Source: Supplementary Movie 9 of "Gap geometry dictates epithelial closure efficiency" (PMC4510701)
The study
The authors grow confluent sheets of MDCK (dog kidney epithelial) cells around silicone (PDMS) stencils of defined shape on fibronectin-coated glass. Removing the stencil leaves a cell-free gap without damaging the cells. They examine how two processes, cell crawling on the substrate and contraction of an actomyosin cable along the gap edge (purse-string), act at edges of different curvature.

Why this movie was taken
It is part of the drug experiments, in which each process is perturbed. Phase contrast, no fluorescent marker; the smooth grey area is the gap. Three separate gaps side by side, all labelled fibronectin (FN) 20 µg/ml: left, no inhibitor named; middle, myosin II inhibition (blebbistatin, 50 µM in the paper); right, Arp2/3 inhibition (CK666, 10 or 100 µM in the paper; dose here not stated). Drugs were added 1 h before imaging and kept throughout. One image every 5 min; no clock or scale bar. A black panel means no image is shown for that condition.

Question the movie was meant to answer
How does inhibiting myosin II or Arp2/3 affect the movement and shape of the gap edge, in its differently curved parts?

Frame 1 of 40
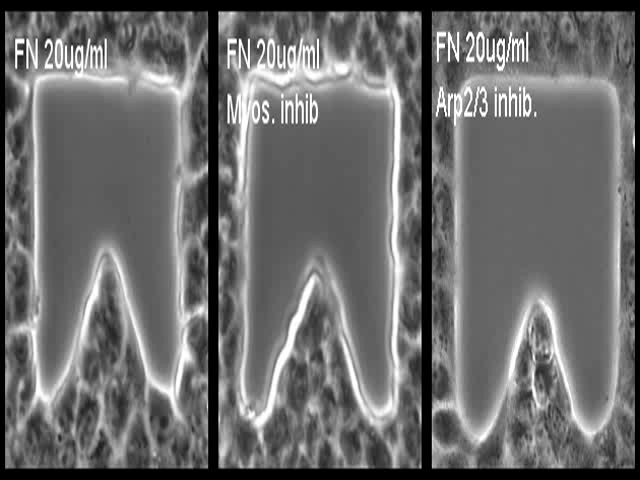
Each panel shows an MDCK sheet, cells joined by adherens junctions, bordering fibronectin that the stencil kept bare. The border cells were not injured, so any movement should reflect their response to free space rather than to wounding. Edge cells have two ways to advance. They can crawl, pushing out lamellipodia built from Arp2/3-branched actin and gripping fibronectin through integrins. They can also assemble an actomyosin cable, linked from cell to cell through the junctions, that myosin II contracts.

The stencil's shape sets these against each other. In the two pockets flanking the tongue of cells, where tissue wraps around the gap, cable tension should draw the edge into the space. At the tongue's tip, the same tension should pull the cells back, leaving crawling to carry them forward. Blebbistatin should weaken the cable and CK666 the lamellipodia.

For now all three sheets still hold the moulded outline, with straight sides and an intact tongue, and no broad lamellipodia are evident, so little migration has occurred. The panels are displayed stretched about twofold along the tongue, so cells look elongated that way without being so, and curvature must be judged with this in mind. The blebbistatin-treated margin is somewhat wavy along its flat edge, but the untreated one is also uneven there, so this is not yet a drug effect. A few rounded, refractile cells sit in the CK666-treated tongue, possibly dividing or poorly attached. Phase contrast cannot show the cable itself.

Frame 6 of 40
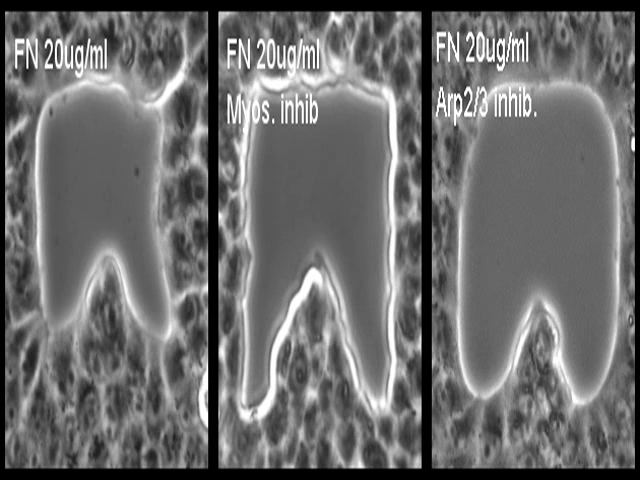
Over these 25 minutes, tissue advances most where the sheet wraps around the gap, and this appears to depend on myosin II. The untreated sheet covers nearly a third of its gap: cells fill both pockets beside the tongue and the upper corners move in, while the tongue's tip stays put. One nearly straight side margin also comes in, roughly two-thirds as far as the pockets, so edge curvature alone does not set the movement and crawling probably contributes there. The CK666-treated sheet covers about half as much, and its advance is more confined to the concave parts. Its pockets become shallower and its corners curve smoothly, while its straight sides move little. Cable tension drawing in concave edges would explain this, without needing Arp2/3-built lamellipodia.

Under blebbistatin the corners stay angular, the pockets barely advance and less than a tenth of the gap is covered, as expected if the cable cannot contract, though the drug would also lower contractility throughout the sheet. The tongue's tip carries a thin, dark nub, probably a small lamellipodium, but it gains very little ground.

The untreated pockets fill faster than the CK666-treated ones. Crawling may contribute, but the starting shapes also differ.

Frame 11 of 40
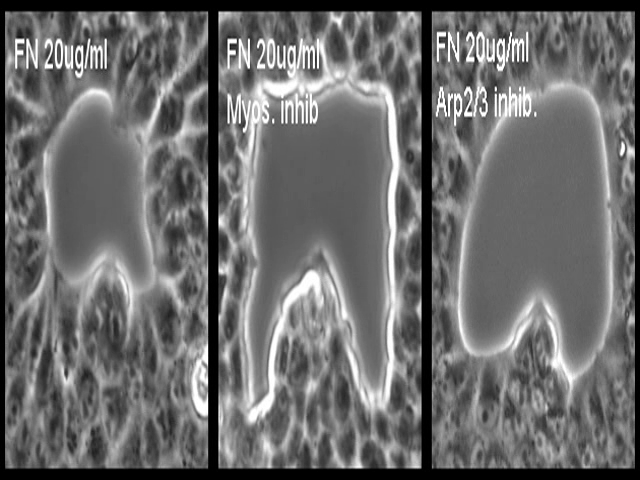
Without drug, the sheet is now closing in from nearly all round, and fastest where it wraps around the gap. Its two pockets have filled almost to the level of the tongue's tip, while the tip blunts and stays put, as expected if a taut cable resists advance of that convex edge. Cells behind the pockets and upper corners are stretched toward the gap, so the advancing margin is probably towing its followers. A thin, ruffled fringe at one upper corner suggests that lamellipodia also contribute.

The CK666-treated sheet keeps rounding its gap: the pockets shallow and one upper corner sweeps inward, but the tip stays still. Contraction thus appears to keep working with Arp2/3 inhibited, though closure is slower.

Under blebbistatin, the pockets remain deep and the corners angular. The clearest movement is one flank of the tongue bulging outward, probably by crawling or spreading of cells no longer restrained by cable tension. The thin protrusion at the tongue's tip lengthens slightly, so the convex edge is the part that advances while the concave ends hardly move.

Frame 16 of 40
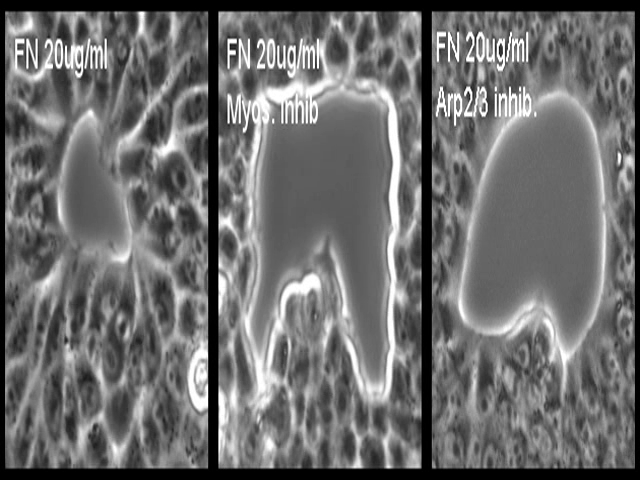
The untreated sheet has erased its inward tongue and is now closing fast, losing over half the remaining gap in 25 minutes. The pockets drew level with the nearly stationary tip within the first 15 minutes, so the convex edge flattened first; the whole margin then swept inward. Cells behind it are stretched toward the gap, suggesting strong pulling. Along one side and the former tongue, the smooth rim gives way to thin, ruffled fringes, probably lamellipodia, so crawling now seems to add to cable tension.

The CK666-treated rim stays smooth, with no such fringes. Its pockets keep rising while the tongue's tip blunts without advancing, as expected if a contracting cable draws in concave edges and holds back the convex one, but closure remains slow.

Under blebbistatin, the outer corners remain angular. The tongue instead pushes out a narrow spike and its flank spreads until it meets the opposite wall deep in one pocket, zipping that end shut. Crawling probably drives this, with little cable tension to restrain the convex edge.

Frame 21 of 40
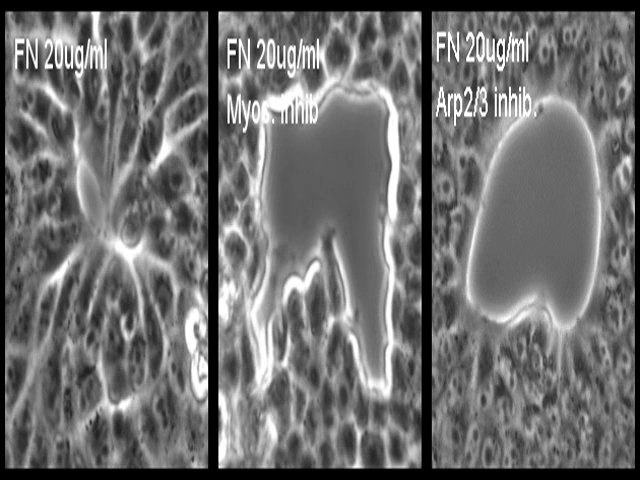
The untreated sheet has almost sealed its gap, leaving only a narrow sliver. Both side margins come in by similar distances but in different ways: on one side cells drawn into long streaks spread across as a thin, ruffled front, probably lamellipodial, while the opposite rim advances as a smooth arc, as a contracting cable would. Crawling and contraction thus probably close the same gap from opposite sides. Cells now converge on the sliver like spokes, so the edge is probably pulling on several rows behind it.

The CK666-treated sheet still closes slowly behind a smooth rim. Its sharpest pocket has pulled up and rounded out, with cells behind it stretched toward the edge, while the tongue's tip stays nearly still. Tension thus still favours the wrapped-around parts.

Under blebbistatin, the tongue's spike pushes farther out and thickens as a cell body moves into its base, and thin, flat cell extensions appear to bridge the narrower pocket from its wall to the tongue. Elsewhere the margin keeps a thick, bright rim and hardly advances; the deep pocket beyond the tongue barely shortens. Cells can evidently still protrude, but only locally and unevenly, probably because no taut cable coordinates the margin.

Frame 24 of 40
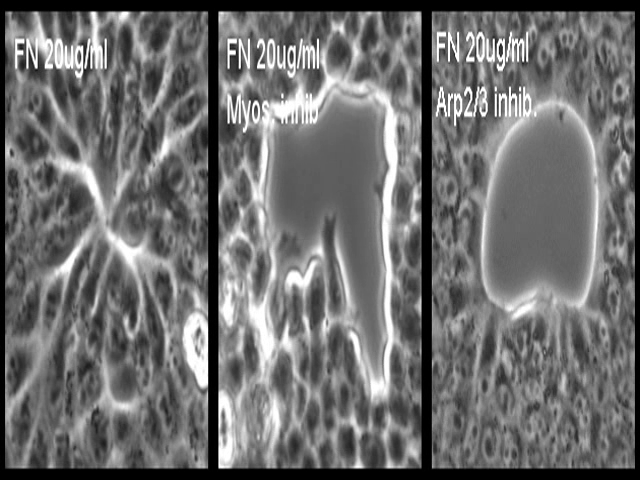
The untreated sheet has now sealed its gap. The last sliver shut within about 10 minutes as one curved margin swung across to the other, leaving a bright seam. Cells still radiate from it in long streaks, so the tissue has not yet relaxed its stretched shape. Whether junctions have formed across the seam cannot be seen here.

The CK666-treated sheet has nearly flattened its tongue side: both pockets rise almost level with the tip, which barely moves, while cells behind them elongate toward the edge. One side and its adjoining pocket now sweep inward fastest, still behind a smooth rim. The untreated sheet passed through a similar shape earlier, so Arp2/3 inhibition appears to slow this sequence rather than reroute it.

Under blebbistatin, cells largely cover the narrower pocket, with a dark, ragged protrusion at its mouth. The tongue's spike broadens and lengthens slightly, and a small protrusion appears on the opposite wall. The deep pocket narrows toward a point as the tongue's flank nears the wall, but its end hardly rises, as expected of local crawling without effective cable contraction.

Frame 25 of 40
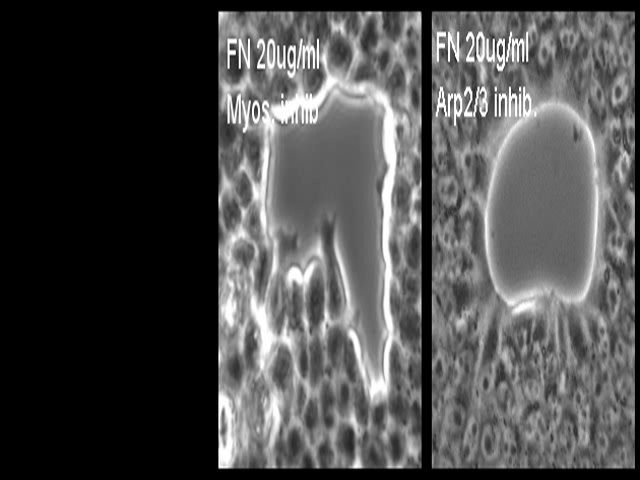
The untreated sheet's record ends here, just after its gap sealed, roughly two hours into imaging. The blank panel means no image is shown, so whether its stretched cells relax or the seam matures into junctions cannot be followed.

In these five minutes the two drugged sheets change only slightly. The CK666-treated rim creeps inward along one side and in the remains of its pockets, covering about a twentieth of its gap, still smooth and without ruffles, while the former tip hardly moves. Cells behind that edge stay drawn out toward it, so contraction is probably still pulling on the tissue, slowly, with Arp2/3 inhibited.

The blebbistatin-treated margin is nearly unchanged: the deep pocket keeps its pointed end, the outer corners stay angular, and the spike and ragged protrusion persist with little net advance. Those cells can hold protrusions out over fibronectin, but without effective myosin II contraction the sheet as a whole is not being drawn in.

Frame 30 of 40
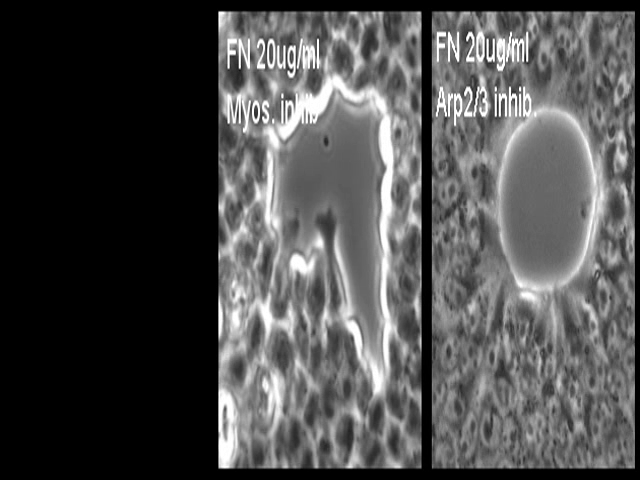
The CK666-treated sheet has now erased its tongue, leaving a smooth oval gap that tissue wraps around almost everywhere. Allowing for the stretched display, it is about a fifth wider across than along the former tongue's axis. The former tip again hardly moved; the pockets drew level with it and their corners then swept past, while one side came inward fastest. With the outward-bulging edge gone, cable tension should pull nearly the whole rim into the gap. The rim stays smooth, and cells behind the former tongue remain stretched toward it like spokes. Contraction therefore probably suffices to remodel the gap with Arp2/3 inhibited, though the drug may not block crawling completely.

The blebbistatin-treated margin grows more irregular. The spike's tip spreads into a small fan on a thin stalk, probably a lamellipodium whose cell body cannot follow well without myosin II contraction. Cells in the narrower pocket creep forward, and a wedge of tissue pushes in near one outer corner, while the deep pocket stays pointed and its end barely rises. These local advances do not smooth the edge.

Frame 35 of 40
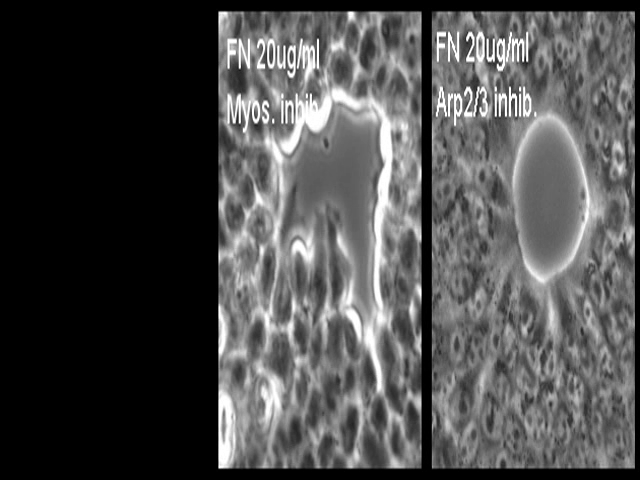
Blebbistatin-treated cells now close the deep pocket from its sides. The tongue's flank and the opposite wall meet near the pocket's end and zip together over about 15 minutes, leaving a bright seam. The end therefore rises by side-to-side contact, probably driven by crawling and spreading, rather than by a contracting arc. Elsewhere advance remains piecemeal: the spike's fan frays and shrinks back while its stalk thickens and a second process extends alongside, a slender cell stretches along the wall at the narrower pocket's mouth, and a rounded lobe pushes in near an outer corner, leaving the margin more scalloped.

The CK666-treated gap loses about a third of its area, still behind a smooth rim. It shrinks mainly across its wider dimension: once the stretched display is allowed for, a broad oval has become nearly circular. Its more curved ends thus came in fastest, as cable tension predicts, without visible ruffles. One end moved about twice as far as the other, and the rim forms a slight point where a bright streak reaches it from the former tongue, so uneven tissue resistance or anchoring probably also shapes closure.

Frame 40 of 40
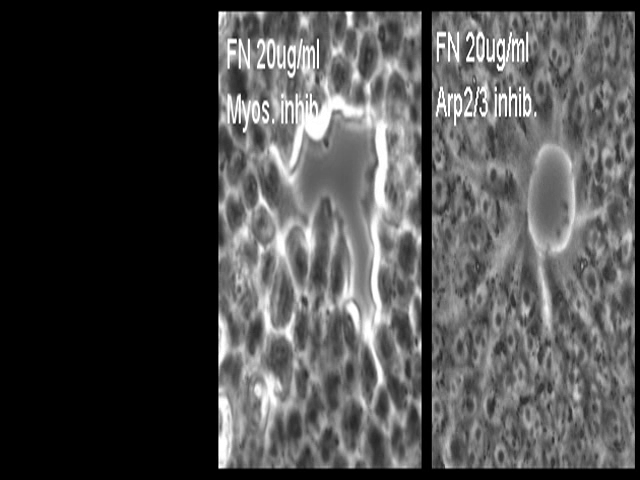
The CK666-treated margin now advances about one and a half times faster, covering more than half its remaining gap behind a rim that is still smooth and free of visible ruffles. Area covered per minute hardly rises, because the rim itself is shrinking. The gap ends nearly circular once the stretched display is allowed for, as an evenly tensed cable would make it. The lower end blunts and advances as its streak stretches out behind it, probably cells still anchored to fibronectin. In the last five minutes the opposite end jumps inward, perhaps because a local attachment gave way, and this restores the round shape. This fits an increasingly curved cable generating more inward force against patchy anchorage, although residual crawling remains possible.

Blebbistatin-treated cells keep advancing piecemeal. They spread thinly across the mouth of the narrower pocket, tissue at the neighbouring outer corner folds into a sharp V, and tongue cells follow the spike, turning it into a broader column. The deep pocket's end scarcely moves.

At about 195 minutes both drugged gaps remain open, with under a tenth of the starting area left under CK666 and about a quarter under blebbistatin, whereas the untreated one sealed near two hours. Together the sheets suggest that myosin II draws in and smooths concave edges, while crawling speeds closure and advances convex ones.

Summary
MDCK border cells, freed from the stencil without injury, close the gap by crawling and probably by contracting a shared actomyosin cable. Without drug, tissue advanced most where it wraps around the gap, though one nearly straight side also moved in early. The pockets almost filled by 50 min while the tongue's tip stayed still, and the tongue was flattened by about 65 min. One side then spread as a ruffled front while the opposite rim closed as a smooth arc, and the gap sealed by about 110 min, with cells stretched toward the seam.

The CK666-treated sheet followed a similar sequence more slowly, reaching half its starting area near 95 min against 40 min without drug. Its smooth rim absorbed the tongue by about 135 min, leaving an oval gap that became nearly circular (allowing for the stretched display) and was under a tenth of its starting area at 195 min.

The blebbistatin-treated sheet kept angular corners and deep pockets for much longer and halved its gap only near 150 min. Its cells advanced locally instead: the tongue's flank spread, a spike extended from its tip, and facing margins zipped the pockets from the sides. About a quarter of its gap, irregular in outline, was still open at 195 min.

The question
Partly. Inhibiting myosin II impaired the advance and smoothing of concave edges (frames 11, 24, 30), while the tongue, the convex part, still protruded and spread (frames 11–40). Inhibiting Arp2/3 left concave edges advancing and the rim smooth and rounding, but the tongue's tip hardly moved and closure slowed (frames 6–30). Cells well behind the CK666-treated edge were drawn inward much farther than those behind the blebbistatin-treated one. This fits contraction driving concave edges and crawling advancing convex ones. In other MDCK work, CK666 removed lamellipodia and left actin bundles at convex as well as concave edges, while blebbistatin gave protrusions at both (PMC12527913). A still tip under CK666 could therefore mean both less crawling and more cable.

The cable and Arp2/3 activity are not visible here, however, and blebbistatin lowers contractility throughout the sheet. The untreated tip also stayed still at first. There is one gap per condition, and the untreated one is the same recording used in the study's fibronectin-dose movie, so it is not an added replicate. Starting shapes differ, and CK666-treated cells look smaller, so density or magnification may confound speed comparisons.

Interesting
1. Under blebbistatin, the tongue's spike spread into a fan on a thin stalk, then broadened as cells followed (frames 16–40). Protrusion may be uncoupled from pulling the cell body forward. I am moderately confident; labelled actin and membrane, followed by drug washout, could test whether the body catches up.

2. Blebbistatin-treated margins zipped together where they faced each other closely (frames 16 and 35). Contact may substitute for contraction in narrow spaces. The zipping is clear, but whether it builds junctions is not. E-cadherin imaging, calcium depletion and slots of graded width could test this.

3. The CK666-treated gap rounded from an oval to a near-circle, and its margin then sped up, with a streak trailing from one end and a sudden inward jump at the other (frames 30–40). Rising curvature could increase cable force, or attachments could be giving way. The rounding is clear; confidence in its cause is low, from one gap. Traction microscopy, laser cutting of the streak and round gaps of several sizes could separate these.

